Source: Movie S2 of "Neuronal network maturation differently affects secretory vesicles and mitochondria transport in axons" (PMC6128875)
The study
The authors grow embryonic (e17.5) rat cortical and striatal neurons in separate chambers of a microfluidic device. Cortical axons and striatal dendrites grow through microchannels and meet in a middle chamber. They follow how this network develops over days in vitro (DIV) and film the transport of vesicles and mitochondria in the axons.

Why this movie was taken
It is one of two recordings of network activity at different culture ages; this is the later one. The supplement says DIV 14, but the figure legend citing the movies shows DIV 21, so the exact age is uncertain. Striatal neurons express the calcium sensor GCaMP6f (brighter when calcium rises), delivered by AAV. No stimulus is given. Single panel, spinning-disk confocal, ×20 objective, shown in false colour (apparently dark blue low, red to white high). Acquired at 5 Hz for 30 s according to the methods; printed clock 0 to 30 sec; playback accelerated 4 times. Scale bar 100 µm.

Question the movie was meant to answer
Does calcium change in these neurons without stimulation, in which cells, and when?

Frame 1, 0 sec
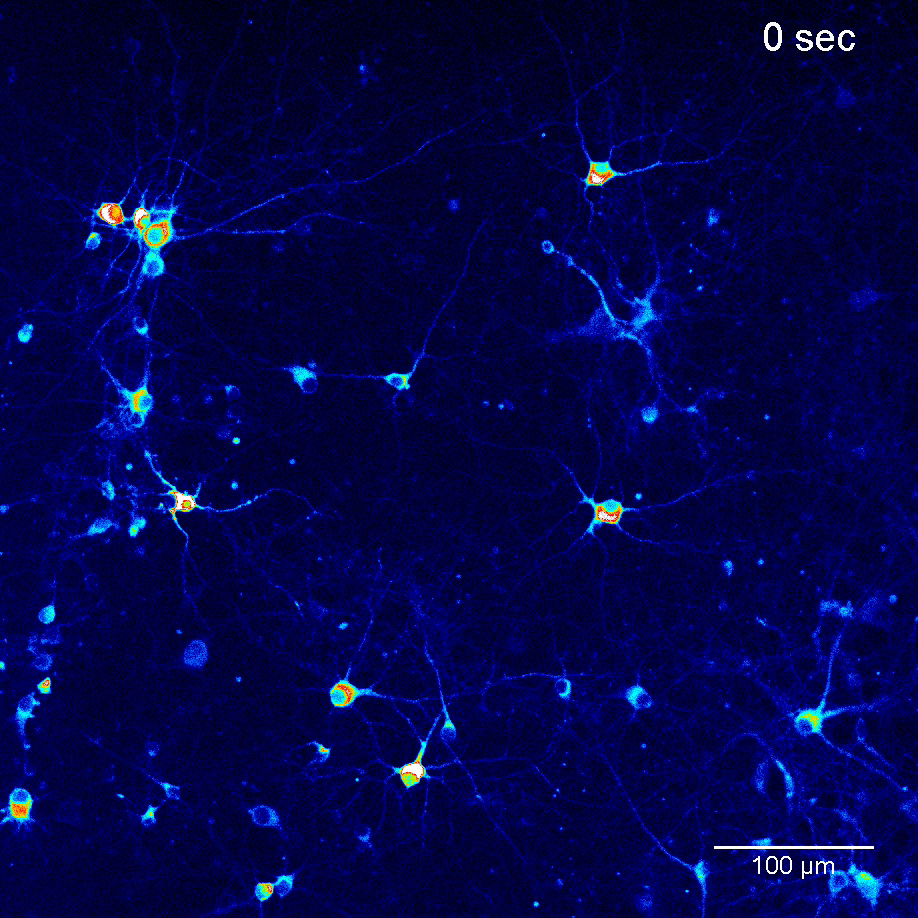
These are striatal neurons in culture, most of them probably GABAergic medium spiny neurons, as in the striatum itself. Such cells are known to rest at hyperpolarised potentials and to depend largely on glutamate, here expected from cortical axons, to fire. Spikes open voltage-gated calcium channels and synaptic input can admit calcium through NMDA receptors; pumps and exchangers then clear it. GCaMP6f follows this with a fast rise and a decay of some hundreds of milliseconds, so 5 Hz can catch spike bursts but not reliably separate individual spikes. With no stimulus given, any rise must come from the culture's own activity. The cortical axons are unlabelled, so their input can only be inferred.

The neurons are well differentiated, with several branching neurites reaching 100 µm or more from cell bodies that lie singly or in small clusters. The sensor fills the cytoplasm and leaves many nuclei dimmer, the usual pattern for GCaMP that is not leaking into the nucleus, as it often does in overloaded or unhealthy cells. A few somata are near saturation while many neighbours are faint. That could reflect different viral expression, resting calcium or ongoing firing, and one frame cannot tell these apart; only changes within each cell will. Small, round, process-free bodies are probably debris or dying cells.

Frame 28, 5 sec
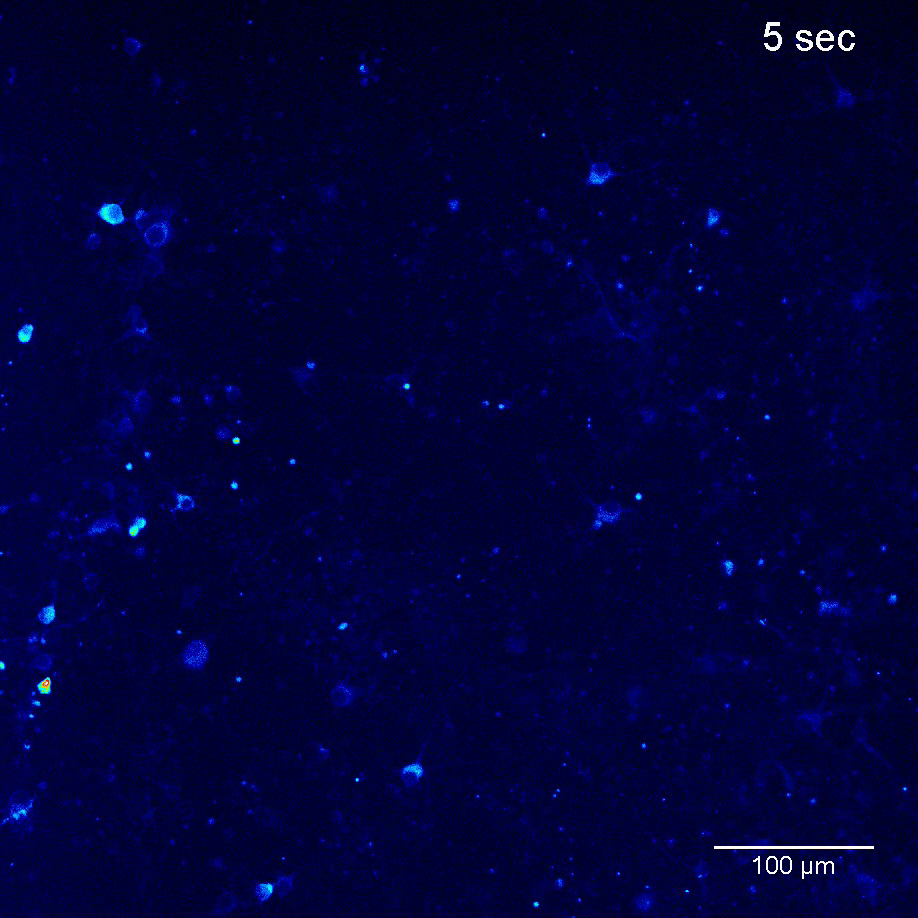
The striatal neurons are clearing calcium together after a shared burst of activity whose onset came before the recording. Neurons hundreds of micrometres apart dim in parallel, most of the fall occurring in the first 2-3 s, while small round bodies between them keep their signal, which argues against bleaching or focus loss. The earlier brightness was therefore largely activity, not just expression. Such a common decline suggests shared synaptic drive, plausibly from cortical axons, although the order of recruitment was missed.

Neurites fade within about 1 s and somata over several. Thin processes have more membrane per volume, so pumps and exchangers probably empty them faster, though their weaker signal also drops out of view sooner. The somatic decay outlasts GCaMP6f's own, suggesting a large calcium load or tapering spikes. By 5 s most somata are faint; a soma in the upper-left cluster stays brighter, perhaps from higher expression or slower clearance.

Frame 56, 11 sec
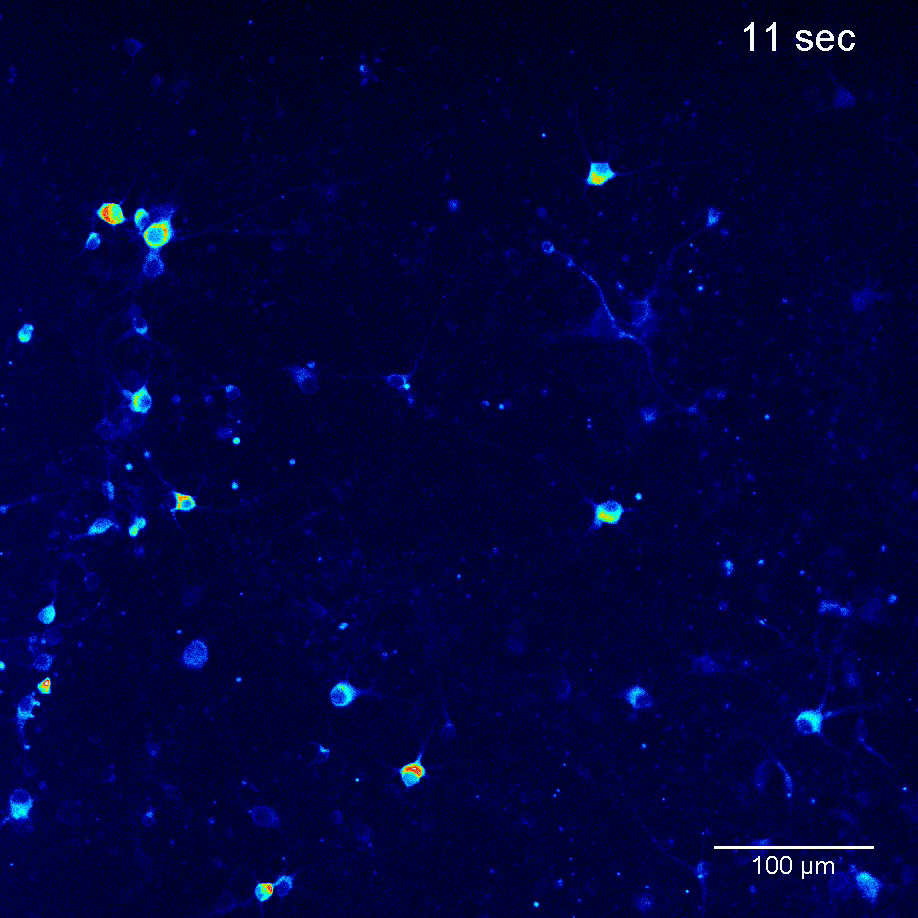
The striatal neurons stay mostly quiet until about 8.4 s, then fire a second shared burst. Small transients in the upper-left soma, joined near 5.6 s by the upper-right soma, suggest that a few spikes can occur without recruiting the network. Recruitment of the burst is partly ordered: the upper-left, upper-right, central and lower-central somata, hundreds of micrometres apart, brighten first, most others follow within 0.2 s, and the left-edge and lower-right cells are last, within about 0.4 s. So scattered a start suggests early shared input or higher excitability in these cells, not a wave passing from neighbour to neighbour. Calcium entry throughout the arbor fits strong synaptic drive with spikes spreading into dendrites. Mostly GABAergic cells are unlikely to ignite this alone: in other compartmented corticostriatal cultures, cutting the cortical connection greatly reduces striatal activity [PMC4403293]. No cortical activity is seen here.

Thin neurites lose half their signal in about 0.8 s and most somata in about 2 s, so somata remain raised at 11 s. A thick dendrite at upper right takes about 2 s, so neurite clearance is not uniformly fast. Small round bodies do not respond; the large round cell at lower left rises only weakly and slowly.

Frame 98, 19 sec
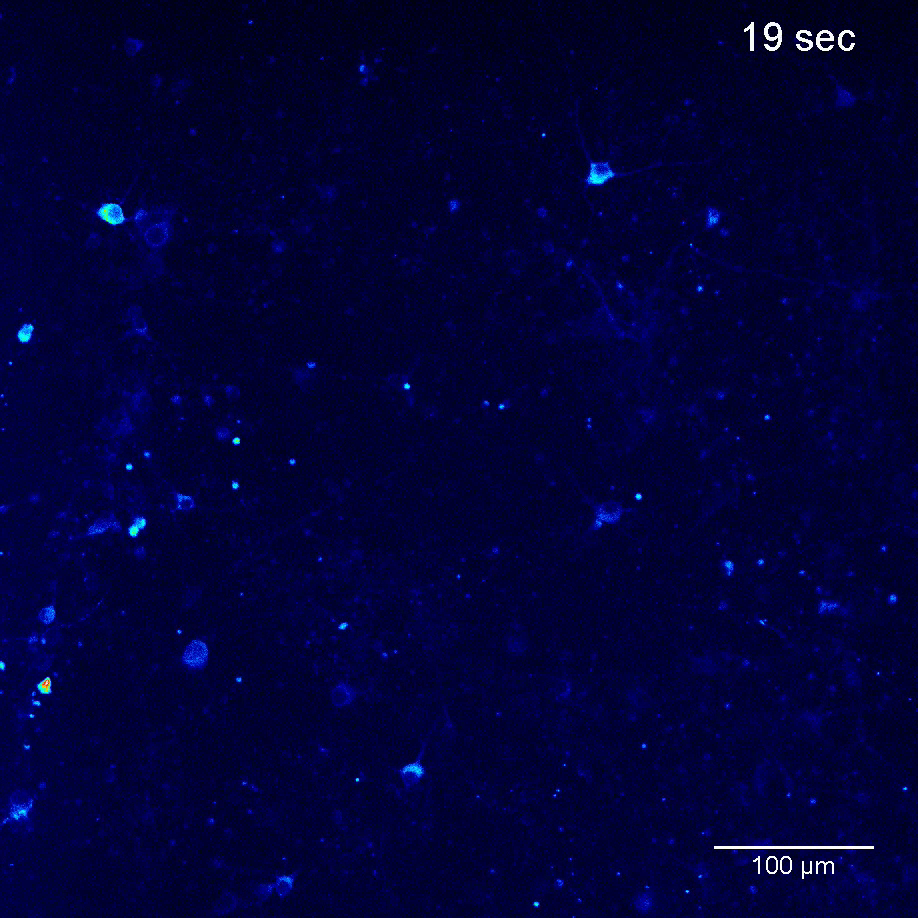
The striatal neurons clear the second burst, a subset then fires weakly at about 18 s, and by 19.4 s a few cells appear to start again. Most somata fall to near rest by 13 s. The bottom-edge soma is slower throughout: it loses half its signal in about 3.6 s against about 2 s in most cells, and still fades after 16 s. Differences in calcium load, buffering by the sensor itself, or lingering spikes could explain this. The slow dendrite at upper right also clears, and the upper-left soma returns to its raised level.

The gap is not silent. The upper-right soma rises alone near 16 s. At 18.2-18.6 s the upper-left, upper-right, central, lower-central and left-edge somata rise together by a few to about 15% of their burst signal, while the large upper-left neighbour stays dark. This mostly subsides by 19 s. It resembles a failed ignition, in which shared input or a few spikes reach some cells but do not recruit the rest.

At 19.4 s the upper-right soma brightens and its thin neurites reappear, as do faint processes near it. This may be the onset of a third shared burst, about 11 s after the second, or another event limited to a subset.

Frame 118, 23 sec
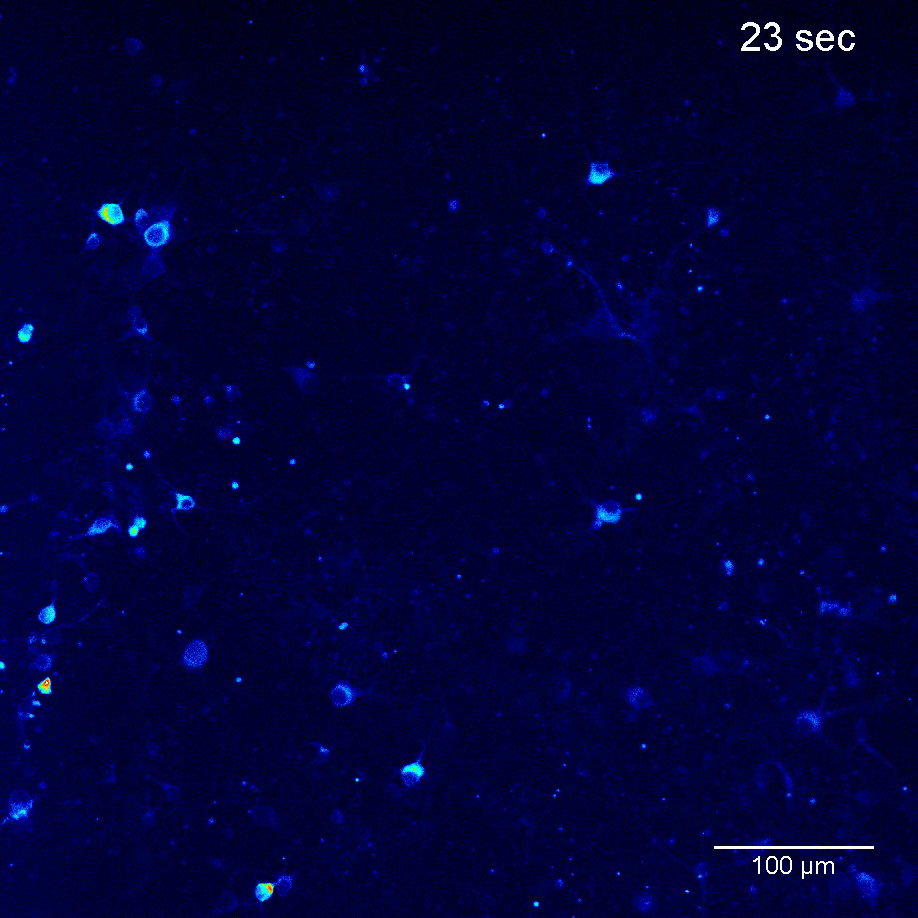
The few cells that brightened at 19.4 s were the onset of a third shared burst, not a subset firing alone. The upper-right, lower-central, upper-left and central somata lead by 19.6 s, nearly all neurons with neurites, including the large upper-left neighbour, are rising 0.2 s later, and the lower-right, left-edge and mid-left cells are again among the last. The order closely repeats that of the second burst, so early recruitment looks like a property of certain cells or of the input they receive. In other cultured networks some neurons consistently fire first in bursts [PMC3704672]. Leading does not make these cells the trigger, which is probably unlabelled cortical input. The interval of about 11 s from the second burst fits a network that fires and then needs time to recover, although two onsets cannot establish a rhythm.

Most thin neurites fade by 21 s and most somata decline over 2-3 s. The bottom-edge soma and the upper-right dendrite again clear late, so slow clearance looks like a stable trait of each, such as strong buffering or calcium load. The large round cell at lower left rises slightly again, far less than the neurons around it.

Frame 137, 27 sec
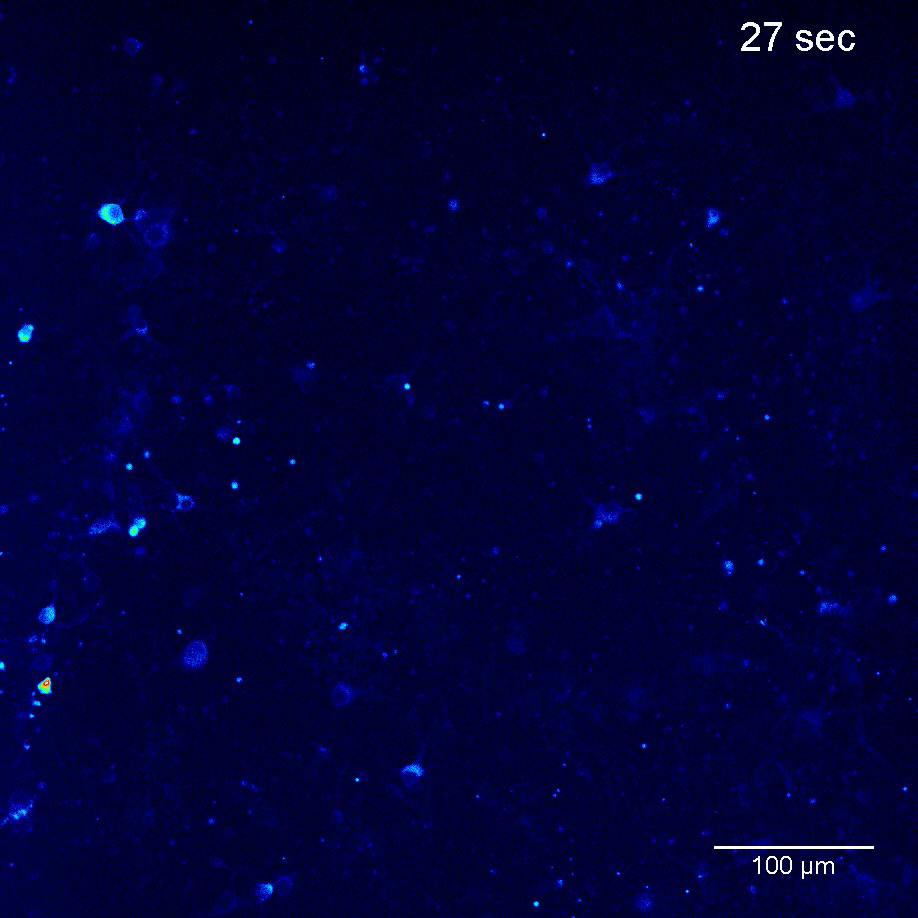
The striatal neurons finish clearing the third burst and no shared activity follows, but single cells are not silent. The large upper-left neighbour falls to a faint ring around its dark nucleus by about 25 s, and the central and upper-right somata are near rest by then. The bottom-edge soma is again late, holding about half its signal at 24.5 s and a sixth at 27 s, while the slow dendrite has almost vanished. These tails outlast the sensor's own decay; besides buffering, mitochondria that took up calcium during the burst may be releasing it slowly.

The upper-left soma returns to its raised level, with small transients near 24.4, 26.4 and 27.2 s that fit a few spikes each. A small dim cell body near the star-shaped soma rises alone at about 25 s to roughly its burst level, then fades slowly. These neurons therefore do not fire only when the network drives them; weak single-cell activity continues between bursts without spreading. A very bright small body near the left edge hardly changes, so its brightness probably reflects high sensor content or failed calcium control rather than firing.

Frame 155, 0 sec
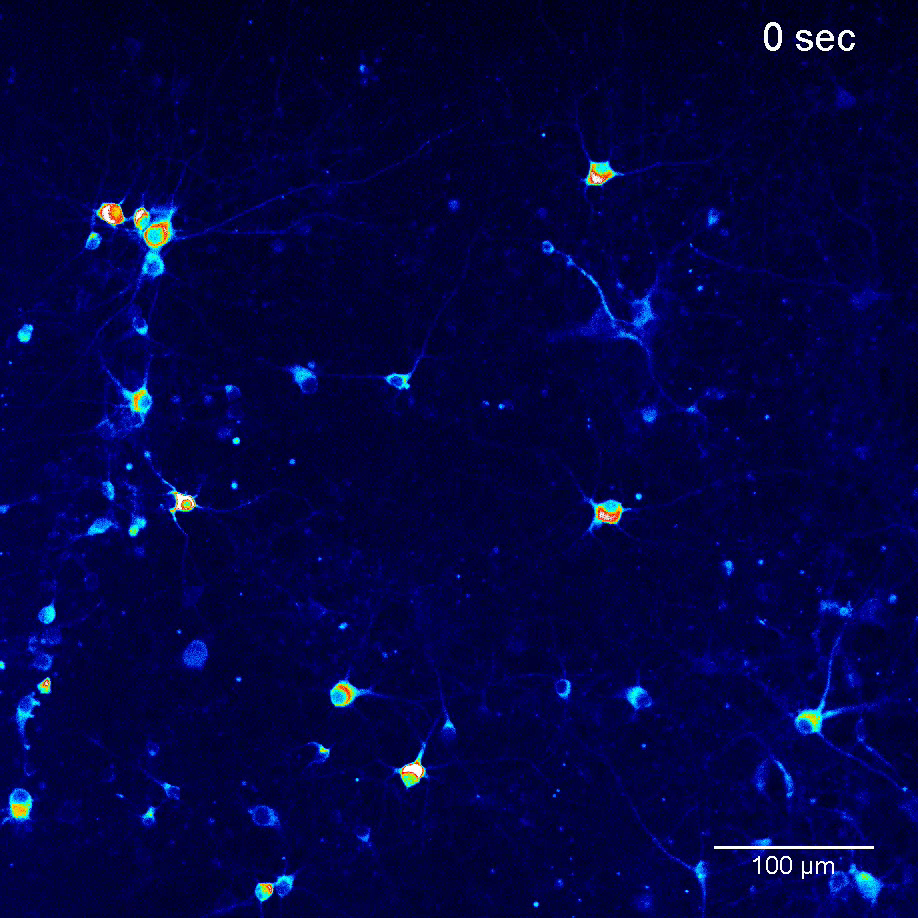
The striatal neurons show no fourth burst before the 30 s recording ends, but a few cells are briefly active. Near 28 s the upper-right and left-edge somata and a few small cell bodies rise slightly together, and the upper-left soma rises near 29.4 s; neither event spreads. This resembles the weak partial activation at 18 s, but is smaller. The clock then returns to zero, so the sudden field-wide brightness is the first burst replayed, not new firing. The bottom-edge soma keeps fading to the end.

Setting the end of the recording beside the burst shows how strongly firing is shared: neurons almost invisible at rest, such as the large many-branched cell at lower right, fill soma and dendrites with calcium, whereas the large round cell at lower left gains little and the small bright body near the left edge hardly differs.

Thin neurites are still lit at clock zero and already fading, at a level like that about 0.8 s after the later onsets, so the first burst probably began about that long before recording. That puts the intervals near 9 and 11 s, consistent with burst and recovery. The next burst might have been due around 30 s, just as the recording stops.

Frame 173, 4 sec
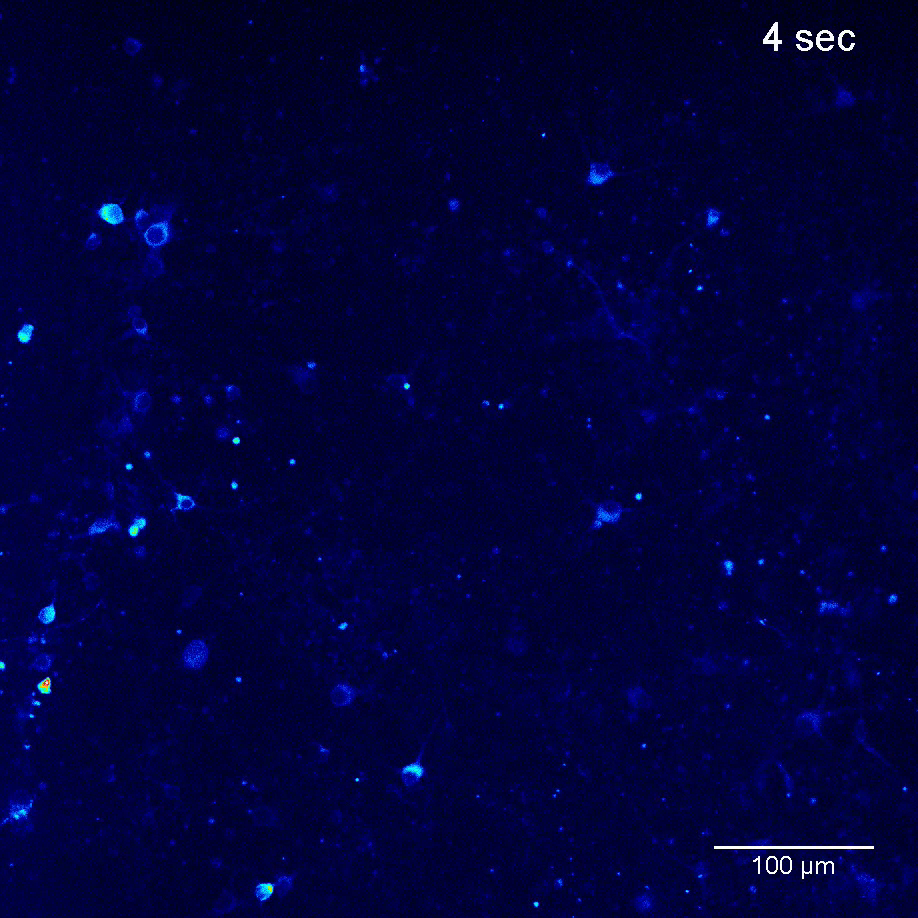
This is the first burst's recovery replayed, with the striatal neurons again clearing their shared calcium load. It is not an independent fourth event, but it allows a cell-by-cell comparison with the later bursts. The thinnest neurites lose about three quarters of their signal within 1 s, the thicker dendrites of the lower-right cell clear over about 3 s, and most somata over 3-4 s. That order fits faster extrusion where membrane is large relative to volume, although dim processes also drop below detection sooner.

Somata differ too: the small neighbour in the upper-left cluster and the central cell fall to about a third by 2 s and are close to rest by 4 s, whereas the bottom-edge soma still holds nearly half its signal at 4 s and the upper-right dendrite remains faintly visible. Both were also late after the second and third bursts, so slow recovery follows these cells in all three, strengthening the case for a stable trait such as buffering, sensor content or calcium load. The mechanism remains a guess. No new calcium rise appears in these neurons during this recovery.

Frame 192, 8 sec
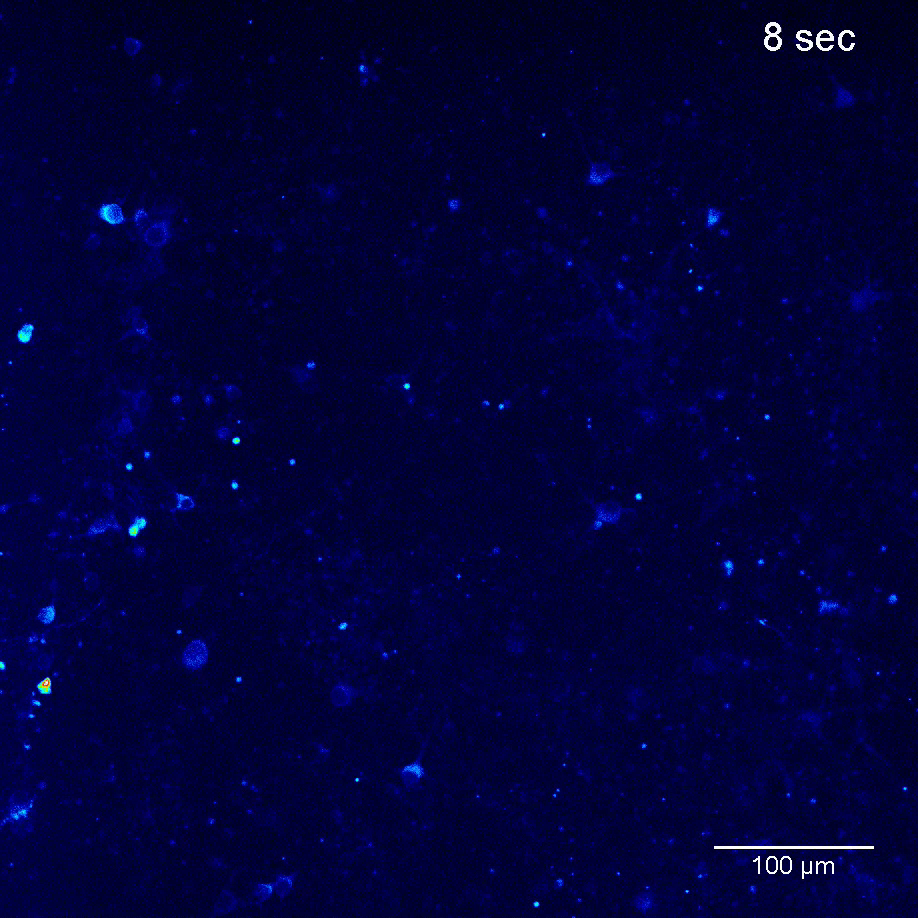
The striatal neurons complete their recovery and come close to rest, still within the replayed first burst. The bottom-edge soma, one of the brightest at 4 s, falls smoothly to about a fifth of its signal by 6 s and is still slightly raised at 8 s. If the burst began about a second before the recording, its tail lasted roughly 7-8 s, similar to its tails after the second and third bursts. Each burst therefore probably loads this cell with a similar amount of calcium, cleared by the same slow route. The large upper-left neighbour also declines gradually to a faint ring, and the upper-right dendrite is almost gone.

The upper-left and upper-right somata show small transients together near 5.6 s, so a weak shared input or a few spikes can reach both without starting a burst. By about 7 s nearly all other somata have reached low calcium, yet the second burst starts only at about 8.4 s. Whatever delays it is thus probably not calcium clearance in these somata, but recovery in the driving network, such as vesicle refilling at cortical terminals or fading of slow potassium currents. Any brightening at 8.0 s is too slight to identify the first cells to fire.

